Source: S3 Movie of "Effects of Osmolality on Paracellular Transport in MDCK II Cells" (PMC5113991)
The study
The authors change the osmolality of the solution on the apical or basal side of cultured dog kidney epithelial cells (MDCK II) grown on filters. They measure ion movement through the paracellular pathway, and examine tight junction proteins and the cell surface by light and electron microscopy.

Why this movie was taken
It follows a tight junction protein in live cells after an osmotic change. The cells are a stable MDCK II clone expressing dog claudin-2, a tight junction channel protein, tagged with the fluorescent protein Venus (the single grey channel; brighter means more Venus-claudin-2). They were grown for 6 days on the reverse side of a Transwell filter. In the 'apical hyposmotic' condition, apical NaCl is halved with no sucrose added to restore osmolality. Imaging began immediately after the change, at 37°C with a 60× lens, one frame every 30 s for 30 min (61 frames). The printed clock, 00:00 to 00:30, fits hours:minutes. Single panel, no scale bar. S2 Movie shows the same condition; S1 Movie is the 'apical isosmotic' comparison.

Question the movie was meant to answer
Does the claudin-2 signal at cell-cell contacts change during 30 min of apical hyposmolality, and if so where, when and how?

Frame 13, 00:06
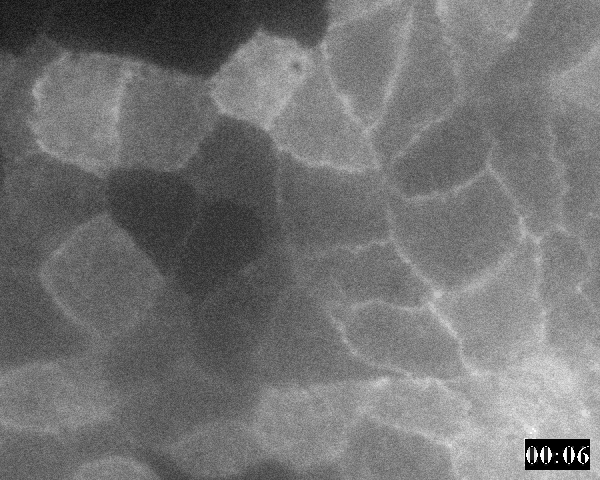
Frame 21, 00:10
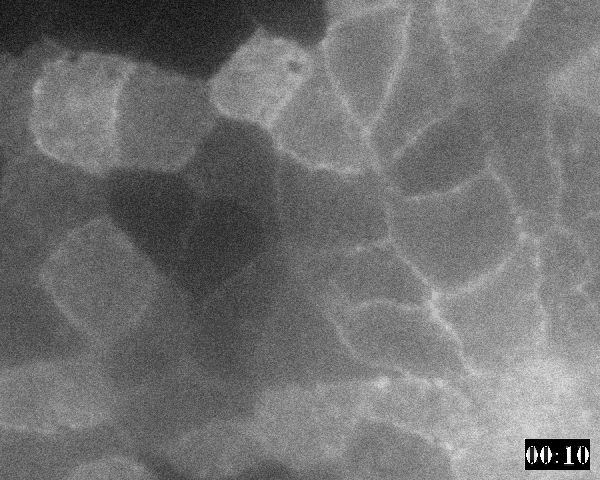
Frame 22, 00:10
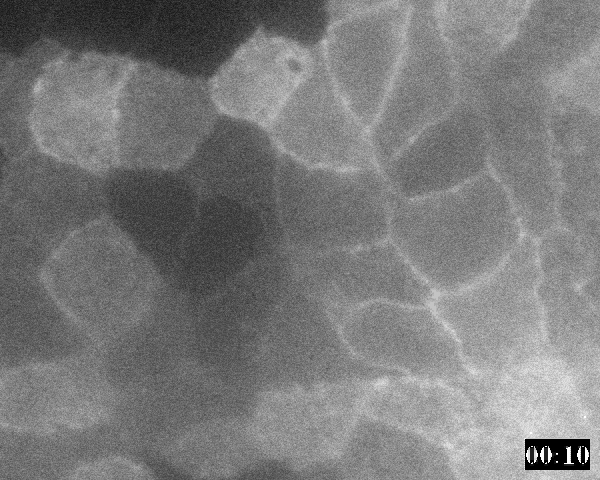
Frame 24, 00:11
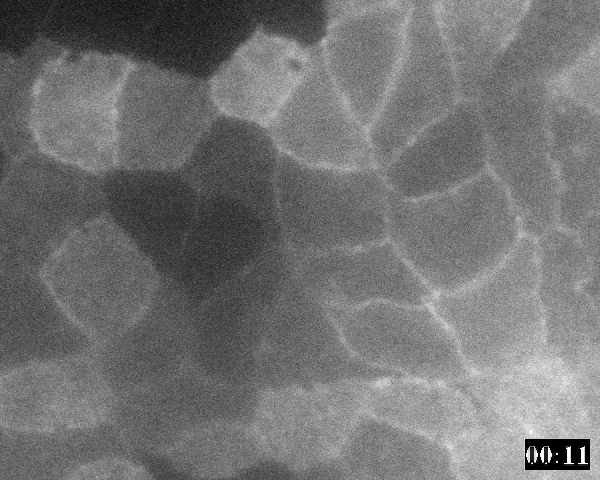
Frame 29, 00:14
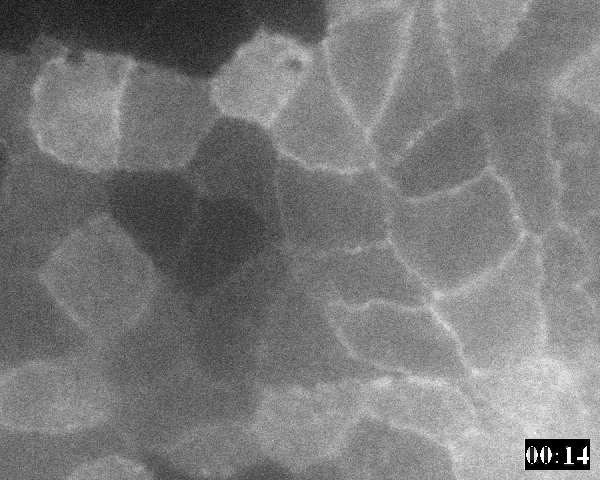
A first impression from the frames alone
The pockets may be protrusions of weakly labelled neighbours pushed into bright cells. Seen: both early pockets are round areas of low Venus signal at the margins of bright cells. The notch opens onto the darkest region, where very faint border-like lines in some frames suggest low-expressing cells rather than bare filter. Inference: in this uneven clone, a bleb from a dim cell pressing into a bright neighbour would look like an empty vacuole or fluid pocket. The cell that seems to contain the pocket may not be the cell that made it. This would change which cell is under pressure and on which side the junction yields.

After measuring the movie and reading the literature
Some dim pockets form without a dim neighbour
Round dim pockets grow and vanish at kidney cell edges after the fluid above is diluted, and two of the six measured formed where no surrounding cell was dim enough to explain them, so a weakly labelled neighbour is not required, although it stays possible for the two pockets named here, above all the open notch.

What could not be tested comes first. With one colour and one focal plane, neither the contents nor the parent cell of any pocket can be established, so the proposal is undecided for the two pockets it names.

The first reader saw correctly. Two round pockets of low Venus-claudin-2 grow at the edges of bright cells and heal: the inner pocket by about frame 52, the notch by about frame 57. The field does not drift. The dark area beside the notch is made of weakly labelled cells, whose borders appear when all frames are averaged. At its largest the notch has no border across its mouth; the border later returns.

A weakly labelled neighbour is nevertheless not required. I compared the floor of six pockets, three here and three in the sister movie S2, with their surroundings. Two of six are clearly darker than everything sampled around them, with none of 44 and none of 45 sectors as dark. They deepen and, in S2, fade gradually. A third, S2 pocket A, is below its dim neighbour by only a few grey levels for about four frames and is above it afterwards, so I do not count it.

Other measurements lean the other way. In four of six pockets a cell about as dim or dimmer adjoins or lies near. The notch and S2 pocket C open onto dim cells, C matches its dim cell's level, and these two are the deepest relative to their surroundings. Blur beside a dark cell, or an unlabelled hollow lying across a border, would give the same result. The named inner pocket is closed in projection: a bright band separates it from the only cell dim enough, and it is darker than the sampled cells to its right. That makes a dim invader less likely there without excluding it. Nor do dark floors exclude a label-poor bleb from any neighbour.

The best account is the authors' own. They describe low-signal circular structures at contacts as bleb-like, and Fig 5B prints two pockets of this very movie. Micrographs show thin-walled, pale blebs beside tight junctions, and surface globules vanish after the gradient is removed. Linking live discs to those blebs is inference: the micrograph blebs are smaller and mostly project upward, so vacuoles or fluid between cells remain possible. I saw no expanding pockets in 23 frames of the isosmotic movie, but my detectors were too unspecific to confirm this.

What remains open is which of two cells makes each pocket. The first reader's mixed-colour, tracer and z-stack experiment would answer it; these movies cannot.

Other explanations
(1) Dim neighbour pressed into a bright cell, as proposed. For: L loses its border and opens onto a dark cell; C has exactly the dim cell's level and is continuous with it; both are the deepest. Against: an unlabelled hollow across a border looks the same; L's floor is above the dark cell (70 against 41-45), though blur could do that; 2 of 6 pockets have no dim supplier. About 35% for L and C, about 15% for A, about 10% for R (its only dim cell lies across a bright band, but brightness alone does not exclude it), under 5% for T and B. (2) A bleb from a neighbour of any brightness, itself poor in label: not excluded for any of the 6. (3) Fluid vacuole inside the bright cell: about 15% for closed pockets; Fig 6A shows clear spaces within and between cells. Unlikely for the open notch. (4) Extracellular fluid pocket at the junction: about 20%; overlaps with the best account. (5) Defocus or refraction by a clear bleb above the cell: untested, may contribute. (6) Drift, bleaching, display scaling: rejected, dips are local, reversible and compared within frames. (7) Bare filter in the dark area: rejected, borders are visible. Rivals overlap and do not sum to one.

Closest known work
PMC5113991 (opened; the nearest): same structures and same movie, explained as osmotic bleb-like structures next to tight junction strands that need claudin-2. What is left as new: only the floor comparison (2 of 6 pockets darker than all sampled surroundings) and the open question of the parent cell. PMC4696811 (opened by word search): hydrostatic pressure on MDCK; returned passages concern permeability and claudin-2, nothing on blebs. PMC9944300 (abstract only): pressure-driven inverse blebs in Schlemm's canal endothelium; hollow pocket into a cell, but other membrane face and cell type. PMC10481669 (abstract only): apical bulkheads under canalicular pressure; different structure. Nine title-and-abstract searches found no report of one MDCK cell's bleb indenting its neighbour under apical dilution.

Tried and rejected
Two automated blob detectors were not selective: focus and border changes gave many hits, and the disc detector gave 56 in isosmotic S1, 204 in S2 and 52 in S3 at its lowest threshold. They therefore do not support absence in S1, which rests on looking at 23 frames. An earlier statement of mine that four of six pockets speak against a dim supplier was too strong: A is marginal and R has a dim cell nearby. Depth at equal width favours the neighbour idea for L but is confounded by blur. A dark patch in S5 near (424,370) was a steady cell centre. Floors darker than neighbours do not exclude a neighbour's label-poor bleb.

